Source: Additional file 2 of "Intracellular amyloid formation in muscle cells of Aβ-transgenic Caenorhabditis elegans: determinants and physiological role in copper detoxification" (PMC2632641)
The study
The authors use worms expressing human Aβ1–42 in body wall muscle (strain CL2120) and control worms carrying the same vector without Aβ (CL2122). They examine amyloid deposits, copper and copper-binding drugs, survival and movement.

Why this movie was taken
It is a representative recording from the thrashing assay, which scores movement in liquid. The caption says it shows control worms, 168 h from the egg stage (5-day-old adults), grown from the egg on agar with 150 μM CuCl2. The caption of the companion file is identical, so the strain rests on the caption alone. In the assay, single worms are placed in an 80 μl drop of M9 buffer, left 2 min, then recorded for 1.5 min; a thrash is a change in bending direction at mid body. The view is a single grey-scale panel with one dark worm; no fluorescent marker is shown. No clock or scale bar is visible, and the playback speed is not stated.

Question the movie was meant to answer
How does a control worm raised on copper move in liquid, and how often does it change its bending direction?

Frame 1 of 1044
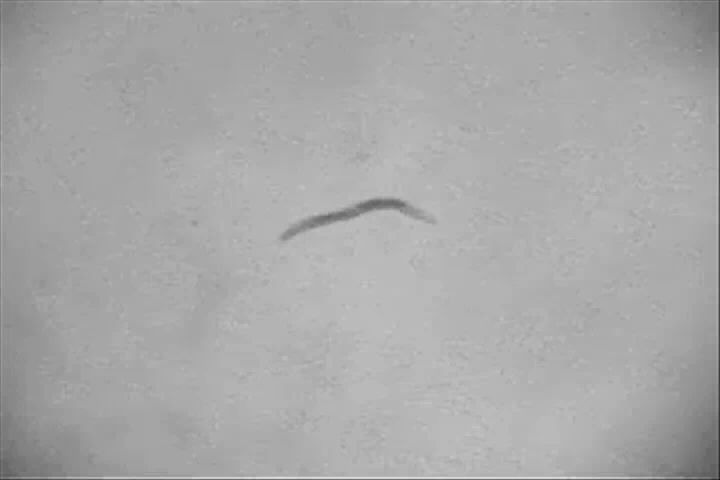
The animal is a single adult C. elegans, said by the caption to be an Aβ-free control raised on copper, and its swimming tests how well its neuromuscular system works. Four longitudinal bands of body wall muscle pull on the cuticle against the pressurised body, two dorsal and two ventral. From other work, cholinergic motor neurons contract one side while driving GABAergic neurons that relax the opposite side, and proprioceptive coupling carries the bend along the body. In liquid this gives fast, alternating C-shaped bends, typically one to two full cycles per second in healthy young adults. Each reversal of the mid-body bend counts as one thrash, so the score integrates motor neuron, synapse and muscle function. Without Aβ, any slowing here would have to come from copper, age or other factors; the movie alone cannot separate these.

The worm is caught in a weakly bent posture: most of the trunk is nearly straight, with a clear bend behind the paler end. That end is probably the head, because the dark gut starts abruptly behind the translucent pharynx, whereas at the other end the gut's darkness fades gradually toward the tail. Curvature this uneven means muscle shortening differs along the body, fitting a worm between strong bends, but one frame cannot distinguish active swimming from a pause.

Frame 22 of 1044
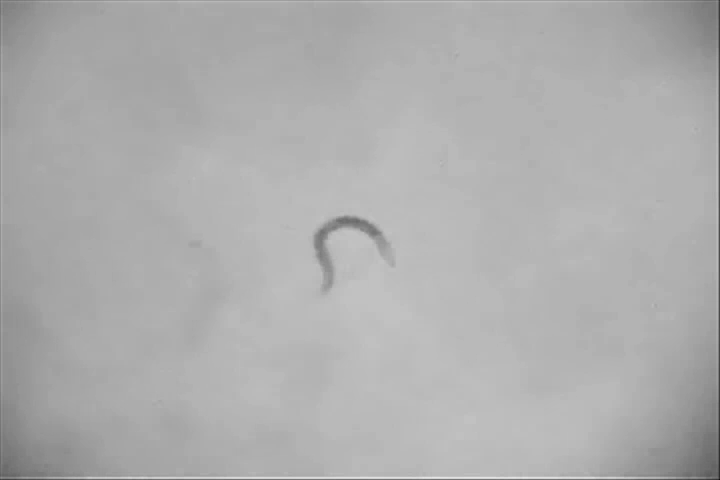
The worm is actively swimming, not paused, and it is backing: a bend that starts at the darker tail end travels toward the paler head and swings the trunk into a deep C. The tail hooks first, while the middle is still slightly curved the other way. The hook then spreads over the mid-body, and the opposite bend is pushed out through the head. The mid-body has therefore reversed once, giving one thrash.

Muscle on the inner side of the C is probably shortening under cholinergic drive while GABAergic input relaxes the outer side, with stretch feedback recruiting successive segments. In other work, A-class cholinergic motor neurons are local oscillators that drive backward movement (PMC5780044), so they are the likely source of this tail-first wave. Why the worm is backing cannot be told; it may have been reversing before the recording began.

The tail is already recurving outward, starting the next stroke. Copper rearing has not abolished strong, coordinated bending in this animal, but one stroke without a known playback speed gives no rate.

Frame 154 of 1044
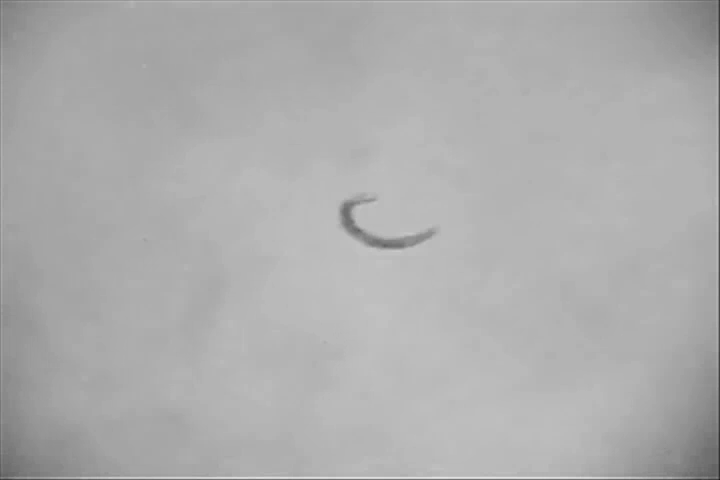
The worm finishes its backward swim with a very tight coil and leaves that coil swimming forward. While it backs, tail-first bends deepen into a loose ring in which the tail crosses the head, and the tail leads as the ring reopens. The next bend to the other side does not give way: the head curls inward, the body overlaps itself, and the ring tightens for about 25 frames. The pale head then slides out first with the tail still curled. From there each bend starts at the head and runs toward the tail.

Backing, deep coil, then forward swimming resembles the reversal and omega turn by which crawling worms change heading (PMC5030097). In other work, tyramine released during reversals inhibits GABAergic neurons, helping head and body bend deeply (PMC6062986); that would prolong one-sided shortening here, but nothing in the movie reports it. The release shows that the bent muscle can still relax. One animal cannot show that copper or age caused the coil.

The mid-body reverses six times here, three or four frames of every five being spent in the two long backward strokes and the coil. Once forward, the strokes become quicker. The worm stays roughly in place.

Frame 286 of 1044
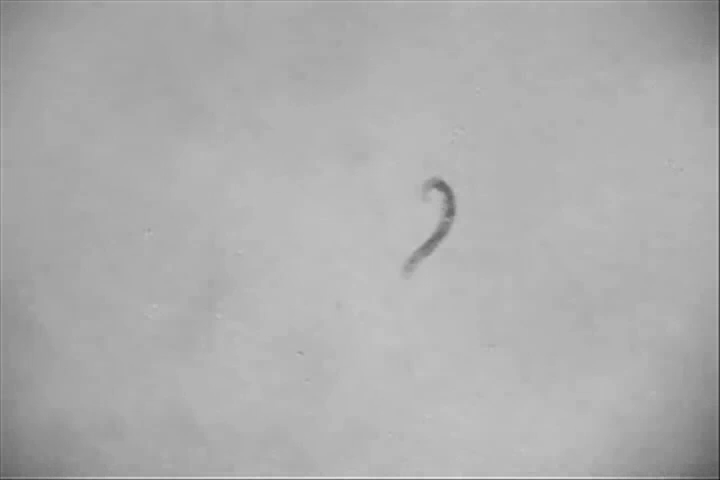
The worm swims forward with a steady alternation of its two muscle sides and no sign of pausing or tiring. The mid-body reverses nine times in this stretch, with one full cycle roughly every 24–32 frames. Both sides can evidently contract and release.

The bending is uneven: the pale end repeatedly hooks sharply, to either side, while the other half stays straighter, and each hook then travels toward the tail. In other work, swimming bends propagate from head to tail, with proprioceptive feedback proposed to carry them (PMC4277086). The hooked end is therefore the head by its translucent pharynx as well as by its leading role, and motor neurons there probably initiate each bend.

Some C-shapes are deep, but the body closes into no full ring. The earlier coils were therefore tied to the backing and turning episode rather than being a fixed inability to relax. Copper's effect remains untestable without an untreated control.

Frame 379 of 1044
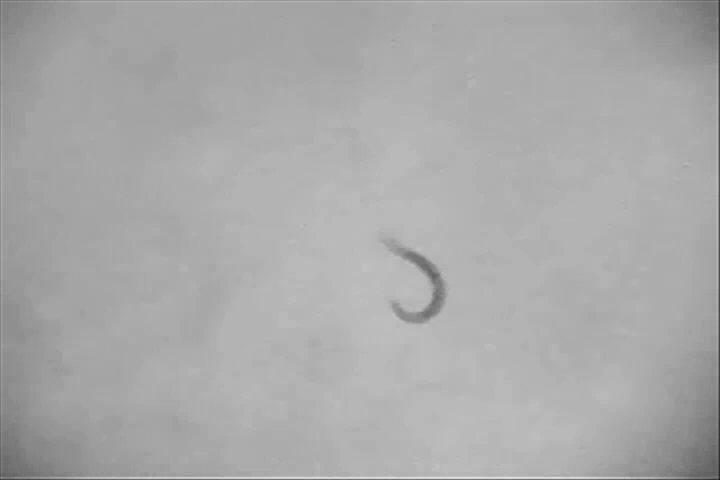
The worm switches from forward to backward swimming. Head-first strokes continue at the start, then the trunk becomes nearly straight with only shallow bending for some 25 frames. For part of this lull the body is also foreshortened by tilting, which makes bend depth there less certain. When strong bending returns, the tail hooks first and its bend travels to the head, the reverse of the preceding strokes. Drive has probably passed from the forward to the backward motor circuit: in other work the two directions use different oscillators, with A-class motor neurons generating the backward one (PMC5780044). In crawling worms, an escape also begins with a pause and then a reversal (PMC5030097), though what triggered this reversal is not visible.

The mid-body reverses about four times. The last full swing, from a symmetrical C to a deep C on the other side, fits within 16 frames; at 25 frames per second and real time it would take about 0.6 s. Muscle on each side still shortens while the other releases.

The strongest curl is now at the tail, because the tail leads, while the pale head trails and stays straighter. The stroke depth varies, but the worm shows no locked coiling.

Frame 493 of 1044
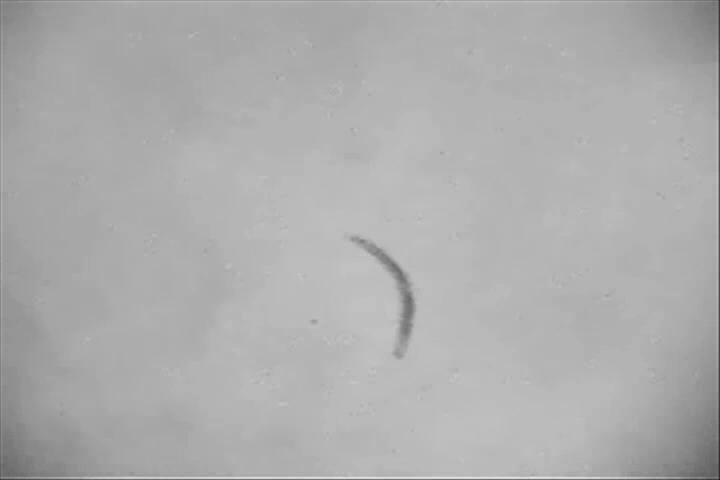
The worm again ends a backward swim in a tight coil and comes out of it swimming forward. First a tail-led stroke closes the body into a loose ring with the slender tail tip projecting, and that ring opens tail first. The next bend, to the other side, winds into a spiral with the pale head curled inside and then into a small, tight ring held for about 20 frames. The head slides out while the tail is still curled, and the following bends run from head to tail. This repeats the earlier order of backing, loose ring, tight coil and forward swimming, so the coil is probably an omega-like turn rather than a random spasm. Muscle along one side is probably shortening over nearly the whole body at once, and it releases fully.

The near-straight postures afterward are phases between separate strokes, not a pause: the mid-body forms a C to one side, then to the other, before reaching a shallow C on the first side. The mid-body reverses about five times in all, the first stroke out of the coil being weak.

Two such sequences make turning a recurrent part of this animal's swimming, still not a locked state. Copper's role remains unresolved.

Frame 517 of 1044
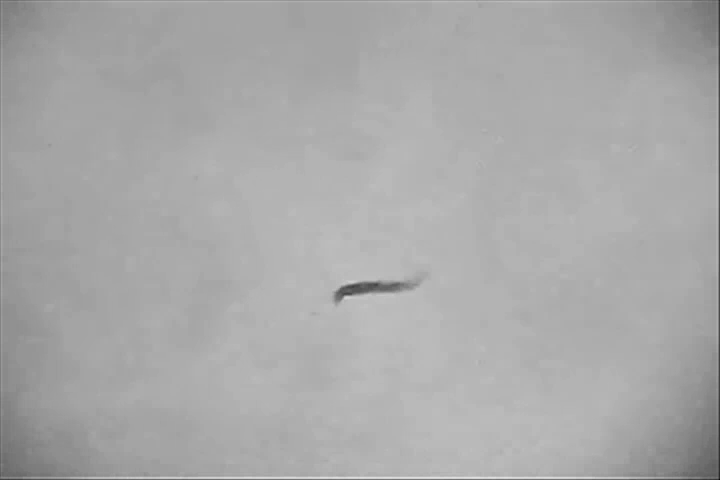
The worm keeps alternating its bends while swimming forward, but it tilts out of the focal plane and looks much shortened. From the shallow C, the pale head folds sharply the opposite way, nearly hidden beneath the trunk. That bend then occupies the mid-body as a V, while the head starts a counter-bend. The counter-bend crosses the trunk and tightens into a hairpin at the tail, as the head begins to turn the other way. Mid-body curvature has probably reversed twice in 24 frames, showing that both muscle sides still shorten and release.

The order of head, trunk and tail fits a travelling wave of forward swimming, probably relayed by proprioceptive coupling between motor neurons. Tilt makes bend depth unreliable, and it could also change which side faces the viewer. The sharp folds are therefore not evidence of stronger contraction, and the count here is less secure than in flat postures.

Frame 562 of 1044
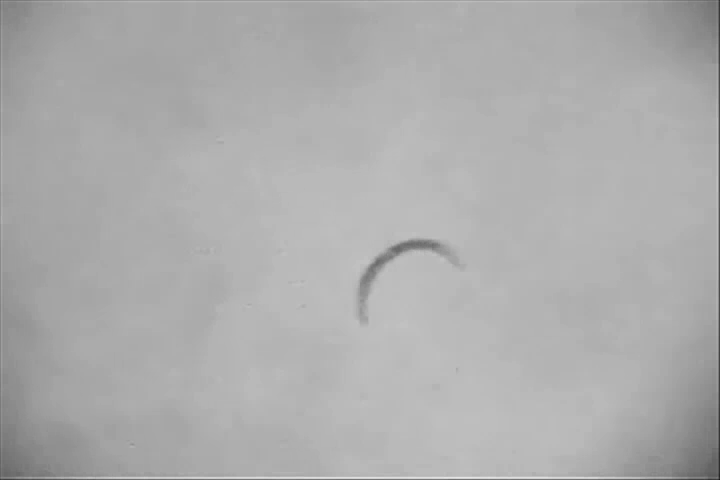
The worm comes back into the focal plane and settles into a regular forward swimming rhythm. The mid-body bends one way, reverses into a deep C without closing into a ring, straightens through an S, then reverses twice more, making four thrashes. Similar phases recur about 26 frames apart, with two reversals per cycle. If playback were real time at 25 frames per second, that would be roughly 115 thrashes per minute; the true rate is unknown.

Each new bend appears at the pale head and spreads toward the tail, where the old bend persists longest. This fits a motor neuron rhythm relayed by proprioceptive coupling, with each side's muscle shortening as the other relaxes. In other work, several parts of the forward motor circuit can generate this rhythm independently (PMC5780042), so the head need not be its only source. Stroke depth varies more than timing, and the animal shows no fatigue here.

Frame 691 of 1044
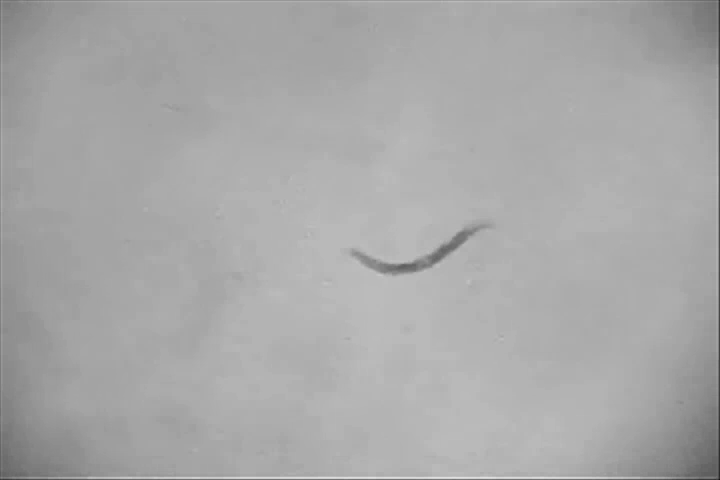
The worm keeps swimming forward with alternating bends, and none of the postures closes into a ring, so contraction on each side still gives way to contraction on the other. The mid-body reverses nine times here. Most full cycles take 24–26 frames, much as before, so the rhythm is largely sustained.

One cycle stretches to 36 frames. The worm releases a deep C, its trunk straightens almost fully, and the head then hooks to the same side again, so a second C forms without an opposite bend between. The opposing muscle was probably not recruited for that half-stroke, perhaps because the head motor neurons did not switch sides. Ordinary alternation resumes at once.

The pale head repeatedly curves opposite to the mid-body before each reversal, fitting bends that start there and are relayed by proprioceptive coupling. The strokes vary in depth but show no progressive weakening, so the neuromuscular system is still sustaining its output.

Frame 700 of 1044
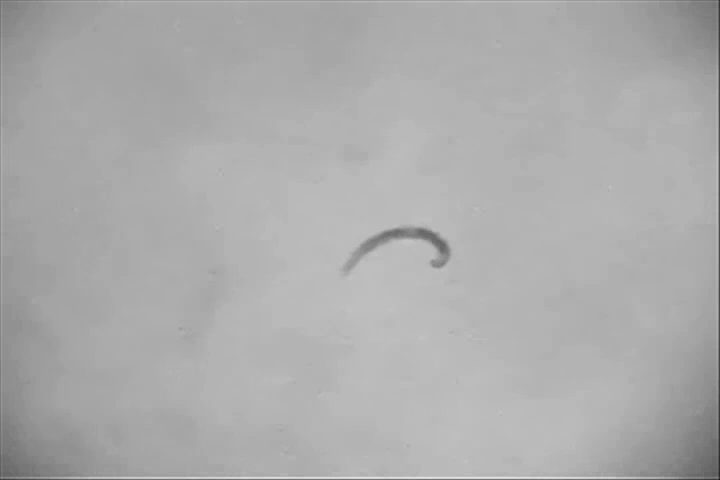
The worm completes one thrash here, and the stroke can be followed almost continuously as a bend travelling from head to tail. The pale head turns against the mid-body first and hooks. The new bend then takes over the mid-body while the old one shrinks toward the tapering tail, and has essentially gone about four frames after the start. Motor neurons near the head probably start the contraction, and proprioceptive coupling recruits muscle farther along while the other side relaxes.

The bend needs only a few frames to cross the mid-body, so this is ordinary forward swimming.

Most of the reversal happens early. Afterward the trunk stays in a shallow C while the head curls farther inward, with no counter-bend yet. One mid-body reversal in nine frames is compatible with my 26-frame cycle but does not test it. This animal still coordinates and relaxes its muscle well, whatever copper's effect.

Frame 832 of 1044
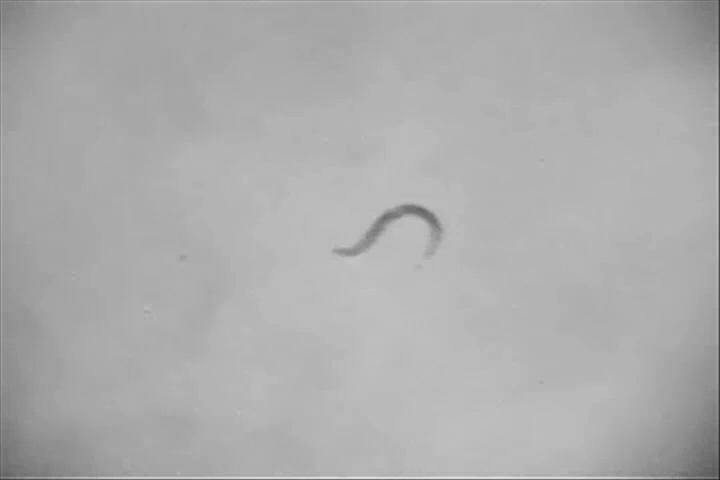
The worm ends its forward swim, lies almost straight for a time, and then starts backing again. First the head hooks and keeps curling until the front half is nearly a spiral while the rear trunk stays almost straight, so this half-stroke lasts about twice as long as usual. Ordinary head-first alternation follows.

The trunk then flattens for about 25 frames, with only slight curves at the two ends and little travel of the bend. Its body is not visibly foreshortened, so the lull is real. When bending returns, the tail hooks first and the bend runs toward the head, ending in a deep C. The same order, lull then reversal, preceded the last backward swim. The lull is therefore probably a pause while the motor circuit changes direction rather than muscle failure or fatigue; escaping worms in other work also pause before reversing (PMC5030097). No trigger is visible.

The mid-body reverses six times in all. The end that now hooks is thin because it is the tail, while the pale head trails. Copper's contribution remains unresolved.

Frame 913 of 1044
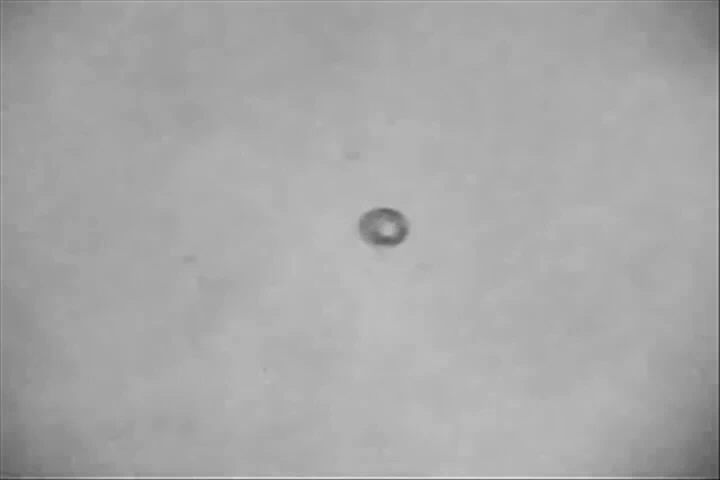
The worm backs through two long strokes and then enters another tight coil, the third such sequence seen. Its tail bends first, the bend spreads forward, and the body closes into a loose ring in which the tail crosses the head; the tail then leads as the ring opens into an S. The mid-body has reversed twice by then. These backward strokes are slow, about 25–30 frames per reversal compared with roughly 14 in forward swimming.

The next stroke behaves differently. The tail-led C is held, then the pale head curls inward to the same side, and the body winds up into a tight ring overlapping itself. Muscle along nearly the whole of one side is probably shortening together, and the handover to the other side is held back for over 40 frames.

This matches the two earlier coils, each of which came second in a pair at the end of backing. It probably starts an omega-like turn: in other work the turn begins with a deep head bend at the end of a reversal (PMC8932558). A regulated turn explains the pattern more simply than a general excess of excitation over inhibition, though this movie cannot exclude the latter, nor test copper. The coil's release is not yet seen.

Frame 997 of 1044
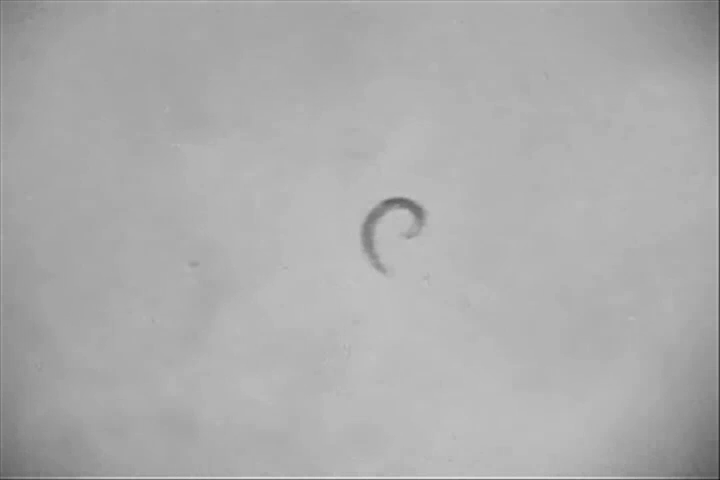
The worm releases its tightest coil head first and swims forward again, completing the turn. The coil tips edge-on as it opens. The pale head extends and bends the opposite way while the tail stays tightly curled, then the trunk straightens almost fully. The head's bend next reaches the mid-body, and further bends follow from head to tail. This is the third time that backing has ended in a tight coil and given way to forward swimming, which strengthens the reading of the coil as a turning manoeuvre.

The mid-body reverses three times soon after release, ending in a deep C. The trunk then straightens, and for about 20 frames the body looks straight or much shorter with dark ends, probably because it tilts out of the focal plane. Its shallow bend there is not evidence of weak muscle, and strokes may be hidden, so neither a pause nor an irregular rhythm can be established.

When the body lies flat again, the head leads a bend that grows into a deep C, showing that strong contraction persists.

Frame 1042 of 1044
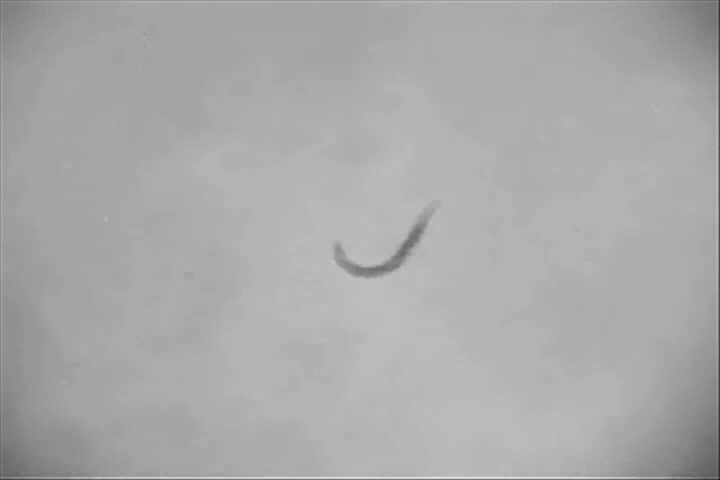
The worm completes one clear thrash, then fails to complete the next alternation. From the deep C, the pale head recurves outward first and the new bend takes over about half the body as an S. It then fills the trunk as an opposite-facing C, with the old bend surviving longest at the tail. This fits motor neurons near the head starting the stroke and proprioceptive coupling relaying it toward the tail.

The trunk next straightens almost fully, but the head hooks to the same side and that bend moves along the body again. The frames between show no opposite bend of the mid-body, so drive to the opposing muscle was probably weak or skipped, as in one stroke of the long forward swim earlier.

The animal ends still swimming forward strongly. Over the recording its mid-body has reversed about 54 times, counting a few uncertain strokes while it was tilted. That is about 78 per minute if playback is real time at 25 frames per second, about 93 at 30, or only 36 if these frames span the full 1.5 min. Copper's effect stays unresolved.

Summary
The worm swims by alternately shortening body wall muscle on its two sides. From other work, cholinergic motor neurons excite one side while GABAergic neurons relax the other, and proprioceptive coupling probably passes each bend along the body. Times are frame numbers because the playback speed is unknown. The head is the paler end, where the dark gut stops behind the translucent pharynx.

The worm alternates between forward and backward swimming. In frames 1–97 bends run from tail to head, so it backs. It then leaves a tight coil head first and swims forward until about 317. After a shallow, partly tilted spell it backs again (345–435), coils tightly, and swims forward from about 440 to 785, tilting out of focus near 500–520. It lies nearly straight at about 787–813, backs a third time, coils most tightly around 913, and swims forward from about 925 to the end. Six rings form, two in each backward bout, and all reopen. It half-skips an alternation near 631 and again near 1025. It shows no paralysis or progressive weakening and stays roughly in place.

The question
How the worm moves is clear: it makes vigorous alternating bends that travel from head to tail for about two thirds of the recording, and from tail to head in three backward bouts that each end in a deep coil.

The mid-body reverses about 54 times in 1044 frames, with an uncertainty of a few from tilt. In steady forward swimming it reverses about every 14–15 frames (105–317 and 533–783), a cycle of roughly 29; in backing, before the final coil, about every 20–30. The total is about 78 per minute at 25 frames per second, 93 at 30, or 36 if the movie spans 1.5 min. Images tend to repeat every sixth frame, as when 25-frame video is converted to 30, so about 90 is perhaps likeliest, if playback is real time. The companion recording with the same caption reverses nearly twice as often per frame in its steady stretch (about every 7.6 frames). Its strain is equally uncertain, and there is no untreated worm, so neither copper's effect nor Aβ's can be read from this movie.

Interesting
1. Each backward bout ends the same way: a loose ring that opens tail first, then a tighter, longer coil from which the head emerges and forward swimming begins (frames 45–105, 387–445, 857–931). This resembles the reversal and omega turn of crawling worms (PMC5030097), in which tyramine helps the body bend deeply (PMC6062986). I am confident of the order but not of its control. Imaging the tyramine-releasing RIM neurons, or filming worms without tyramine in liquid, would test it.

2. The two later backward bouts begin after the trunk goes nearly straight (about 319–343 and 787–813). The second lull is at full body length, so it is real; the first is partly obscured by tilt. It probably marks the handover between forward and backward motor circuits, which use different oscillators (PMC5780044), rather than fatigue. Calcium imaging of A- and B-class motor neurons during the lull would show this.

3. Backward strokes are slower than forward ones, and in both directions the leading end bends most: the head going forward, the tail going backward. This affects the score, since a worm that backs and coils more will thrash less even if its muscles are healthy. I am fairly sure of the difference in this animal. Scoring direction as well as thrashes, across copper doses and strains at a known frame rate, would separate turning from weakness.

